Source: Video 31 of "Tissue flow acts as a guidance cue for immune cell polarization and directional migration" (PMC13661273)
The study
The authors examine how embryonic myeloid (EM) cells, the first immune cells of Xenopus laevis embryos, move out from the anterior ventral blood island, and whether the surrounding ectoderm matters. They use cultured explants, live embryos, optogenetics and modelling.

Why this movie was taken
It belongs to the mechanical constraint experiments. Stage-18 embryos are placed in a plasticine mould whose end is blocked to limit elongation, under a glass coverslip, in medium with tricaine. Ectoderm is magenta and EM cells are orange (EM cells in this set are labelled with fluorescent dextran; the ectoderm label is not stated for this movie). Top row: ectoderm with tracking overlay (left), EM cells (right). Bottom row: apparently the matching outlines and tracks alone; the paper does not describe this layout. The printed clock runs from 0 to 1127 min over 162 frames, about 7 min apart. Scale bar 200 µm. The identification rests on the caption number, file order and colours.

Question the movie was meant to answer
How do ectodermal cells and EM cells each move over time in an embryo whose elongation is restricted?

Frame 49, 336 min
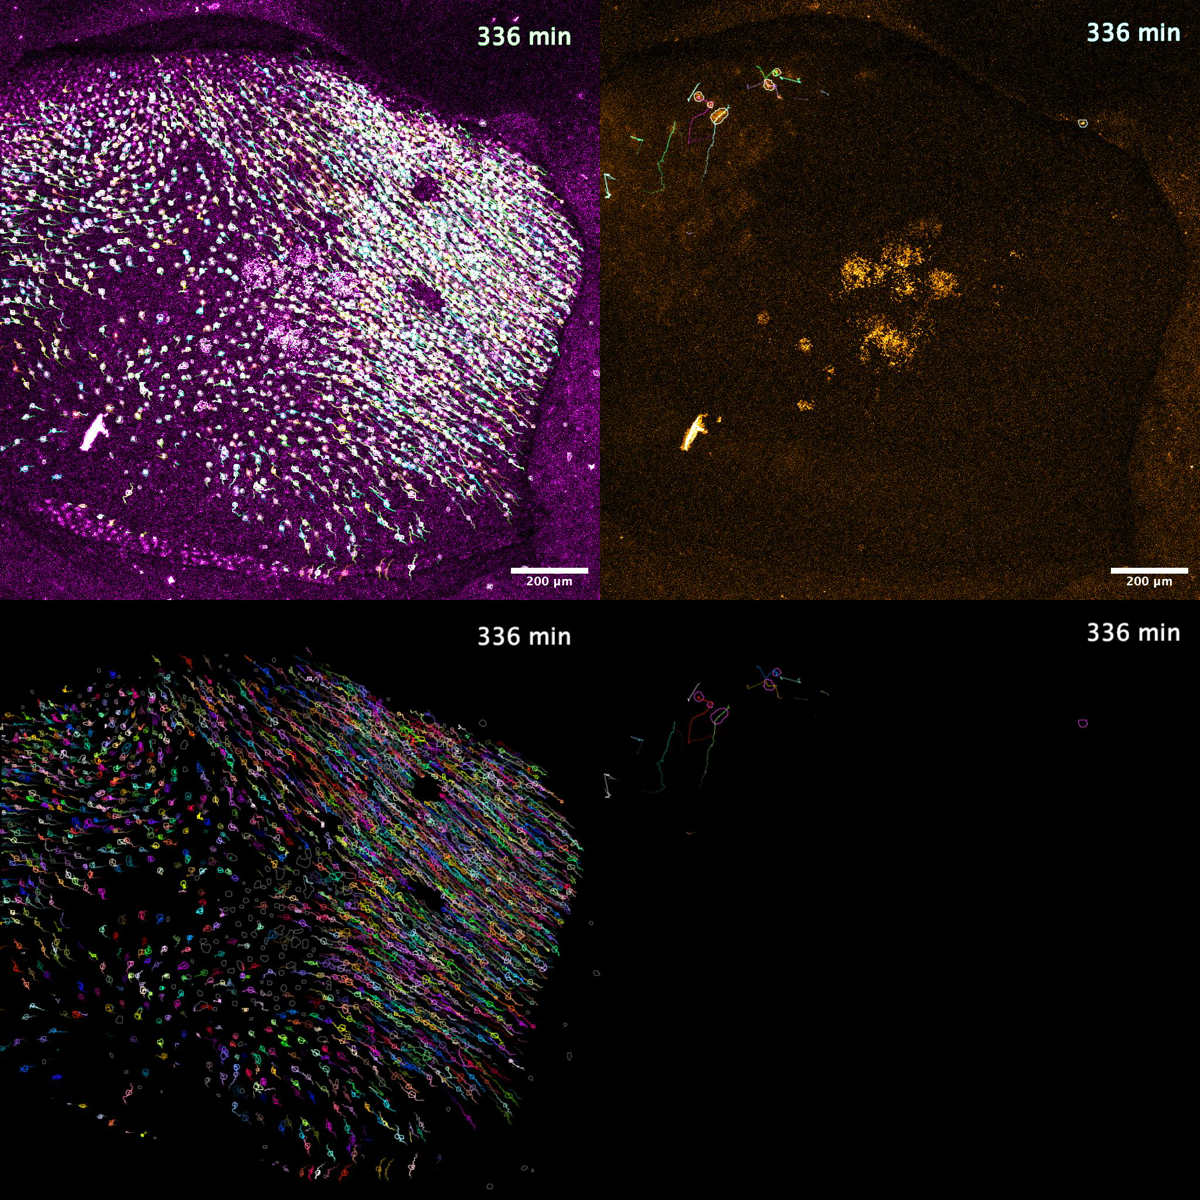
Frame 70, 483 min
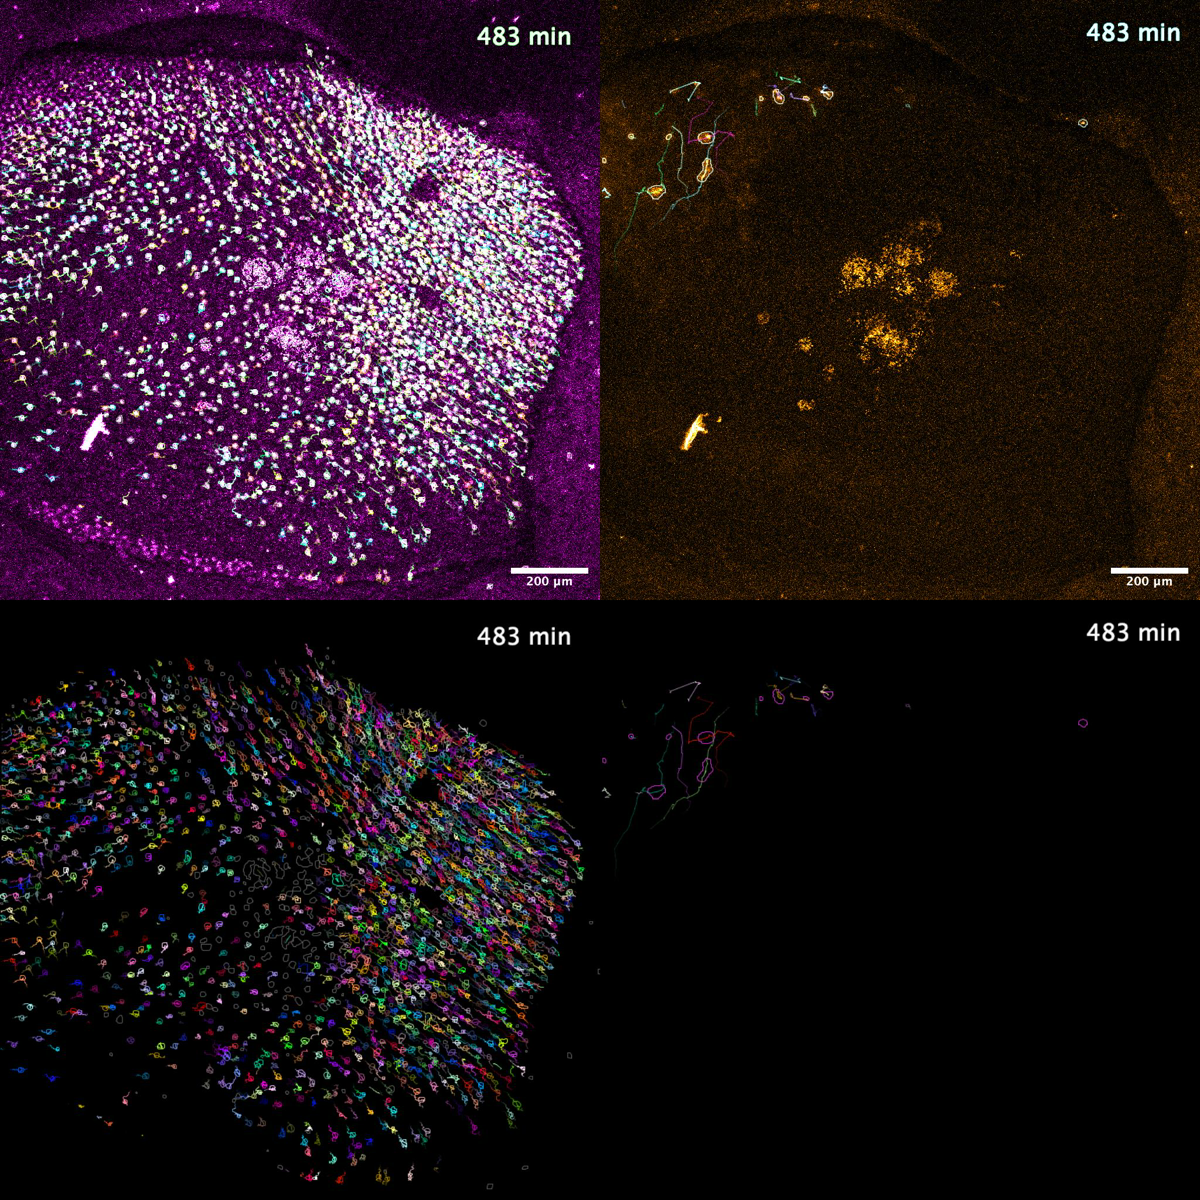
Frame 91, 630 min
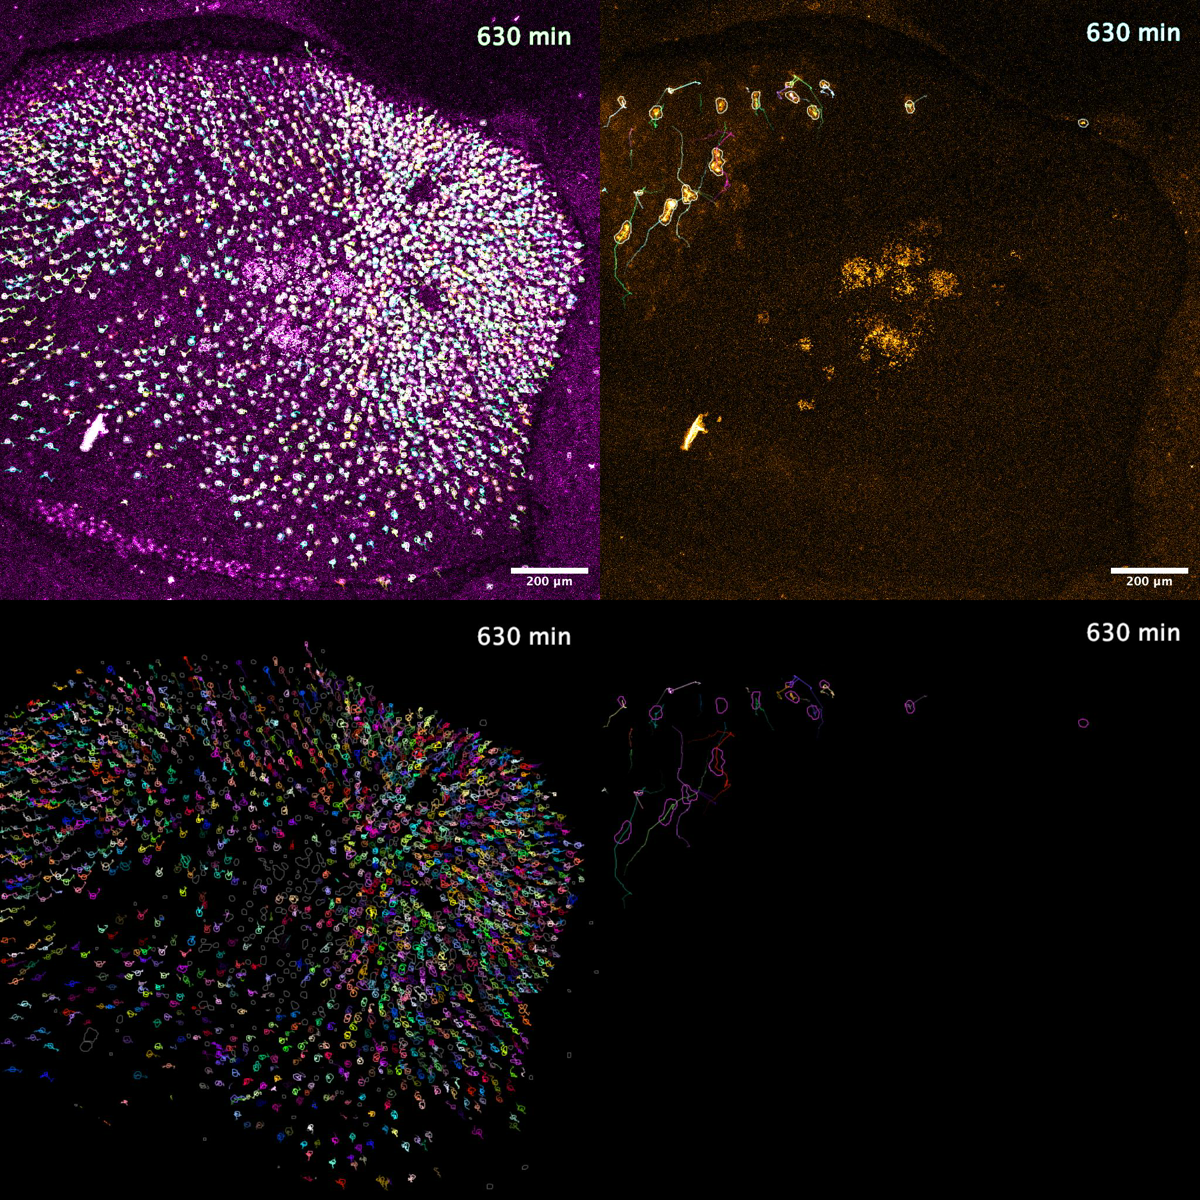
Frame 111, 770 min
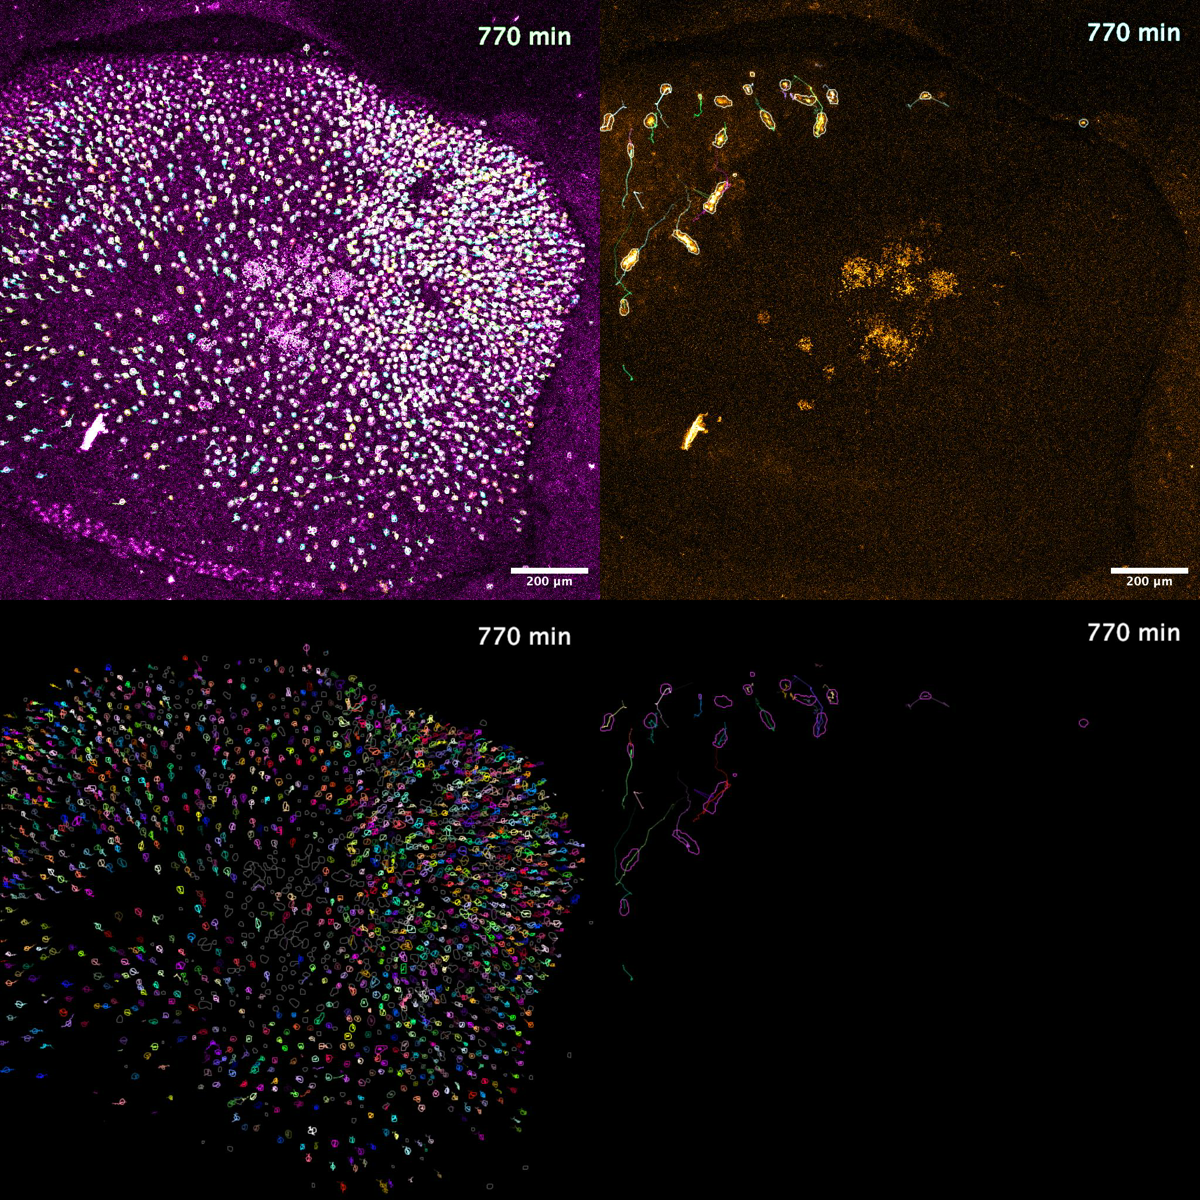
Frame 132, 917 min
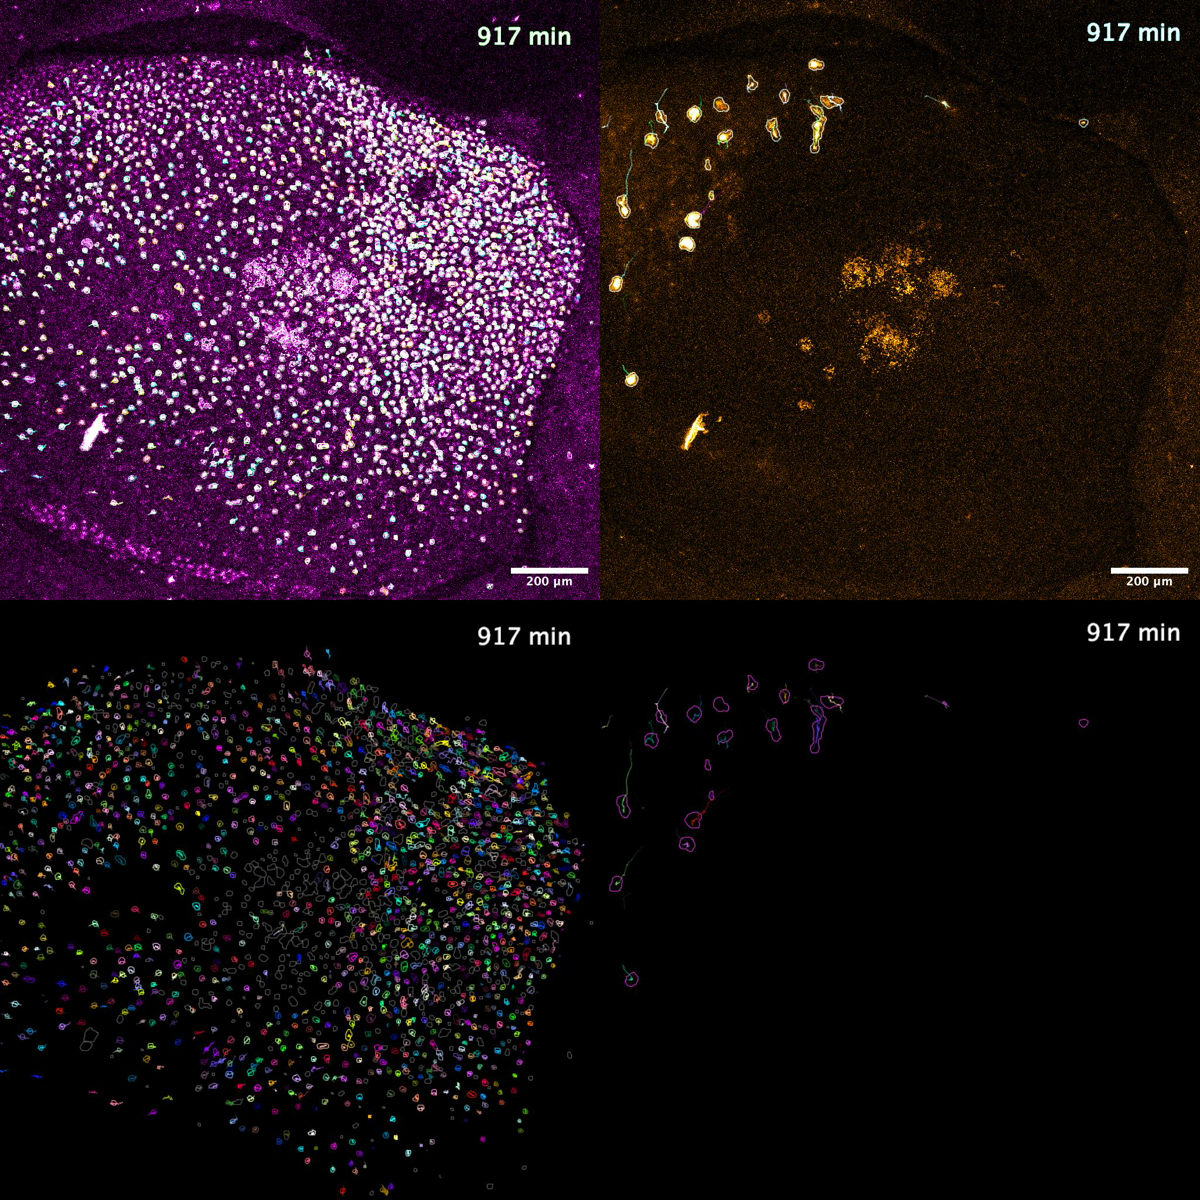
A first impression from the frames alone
Sudden tissue-wide slip of the ectoderm, then a flow field reorganised into a radial fan. In the frames, parallel, nearly stopped ectodermal paths (frames 70-74) give way around frames 77-80 to a backward slip. From frame 79 the paths over the crowded flank fan outward and the opposite streams revive, then shorten again by about frame 102. The rod, clusters and mould-side outline stay fixed, so this was not stage drift. A fast slip followed by weak outward recovery is unlike the smooth slowing before it. Inference: stored elastic tension gave way, internal fluid pressure was lost and then rebuilt, or a contraction occurred despite tricaine. The background does not predict such an event.

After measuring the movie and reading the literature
Sudden backward slip in a boxed-in frog embryo
In one frog embryo prevented from lengthening, the nearly stopped skin ran backward over about 20 minutes and then spread outward for two to three hours; the cause is untested, and a shift of the body in its mould is the likeliest.

One test comes first because it failed. I meant to show that the mould edge stayed still, but that box held the printed scale bar, so its zero displacement proves nothing. No 3D, brightfield or cavity-dye data exist here, so the cause of what follows is untested.

What is seen is firm, in one embryo. An embryo lengthening inside a blocked mould should slow as it meets the wall. Until frame 77 this one does: nuclear speed falls smoothly from 1.0 to 0.33 px per 7-min frame while the tissue lengthens along the image and narrows across it. Within three frames the flank then runs backward. Speed reaches 1.88 px at frame 79, the largest of 161 intervals. Among 1,357 nuclei followed from frame 77 to 80, the median displacement is about 8 µm and the extreme about 22 µm. Block correlation agrees. From frame 80 the tissue expands both ways, at 0.34% area per frame against 0.41% at the start of the film, and this fades over two to three hours as a radial fan. A smaller step follows at frame 91.

Bright clusters and the rod stay still, so the stage did not drift. They are probably on the glass, so they cannot tell a moving embryo from flowing tissue. The EM cells divide: 3 of 7, all dorsal where ectoderm moved most, step with it; 4 of 7 do not, and two of those move 7 px downward beside nearly still ectoderm. A second segmentation of the dorsal cells is inconsistent. Nuclear edges do not retreat measurably. Rigid rotation explains 79% and 63% of the two steps.

I still favour a shift or partial roll in the mould, with settling, at about 45%. Archenteron emptying, normal in Xenopus after stage 20, elastic recoil, and a focus or handling change remain open.

The full event was seen in 0 of 4 other movies, none of which tracks ectoderm in a mould. Small steps occur in 3 of 132 intervals of the other constrained embryo, but jumps also occur in unconstrained and control embryos. The text I read says the ectoderm stopped and a reviewer reply says it does not move. Fig. 7f could contain the spike, but no figure could be opened. The nearest printed case is the paper's own slippage in low-fibronectin explants. What is left is one unexplained event, useful chiefly as a caution when treating this embryo as simply halted.

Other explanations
1) Archenteron fluid loss, then refill or relaxation (about 17%), untested. For: Xenopus normally excretes this fluid after stage 20 (PMC10182286); this embryo went in at stage 18. Against: no measurable retreat of nuclear edges beyond several px scatter, which would also miss a small collapse; divergence not negative in the slip. No cavity dye; stage at 532 min unknown.
2) Elastic recoil of ectoderm or axis (about 15%), untested. For: 77->80 strain (du/dx -0.50, dv/dy +0.93) reverses the preceding (+1.12, -0.40); 4 of 7 EM cells did not follow the ectoderm. Against: 3 dorsal EM cells did. No ablation or tension data.
3) Focus, coverslip or handling change (about 15%), not excluded. For: no z data; orange-patch brightness climbs from frame 78 (25.4 at 77 to 34.5 at 100), though EM cells also enter that box. Against: marks stay put; slip spans three frames, so a single splice is unlikely.
4) Muscle or actomyosin contraction (about 8%), untested. For: axial shortening. Against: tricaine, and no quick return.

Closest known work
Nearest: PMC13661273 itself (opened): ectodermal slippage and retraction in explants on low fibronectin. Same kind of reversal; left as new is its occurrence in one mould-held whole embryo, with the later fan-like spread.
PMC10182286 (opened in passages): archenteron fluid excretion after stage 20; same species and possible window; no ectodermal flow map or mould in the passages read.
PMC5896886 (abstract only): tensile forces in Xenopus axis elongation; no slip.
PMC6993169, PMC11247853 (listing only): blastocyst collapse; analogy only.
Eight searches found no match.

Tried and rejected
Stage drift: rejected on clusters and rod only; the mould-edge box was invalid. Tracking-overlay artefact: unlikely; block correlation agrees and un-outlined nuclei move. Ectoderm sliding over still deep tissue: not rejected; 3 of 7 EM cells follow, 4 do not. Posterior end leaving the wall: none above several px scatter. Purely rigid rotation: incomplete fit. Video 13 positive control: the paper describes slippages there, yet my coarse radial test counted 0 inward intervals in either half. That test failed to find a known case, so its negative is discarded; the main event does not rest on it. First Video 30 map script printed nothing; rerun in a check.

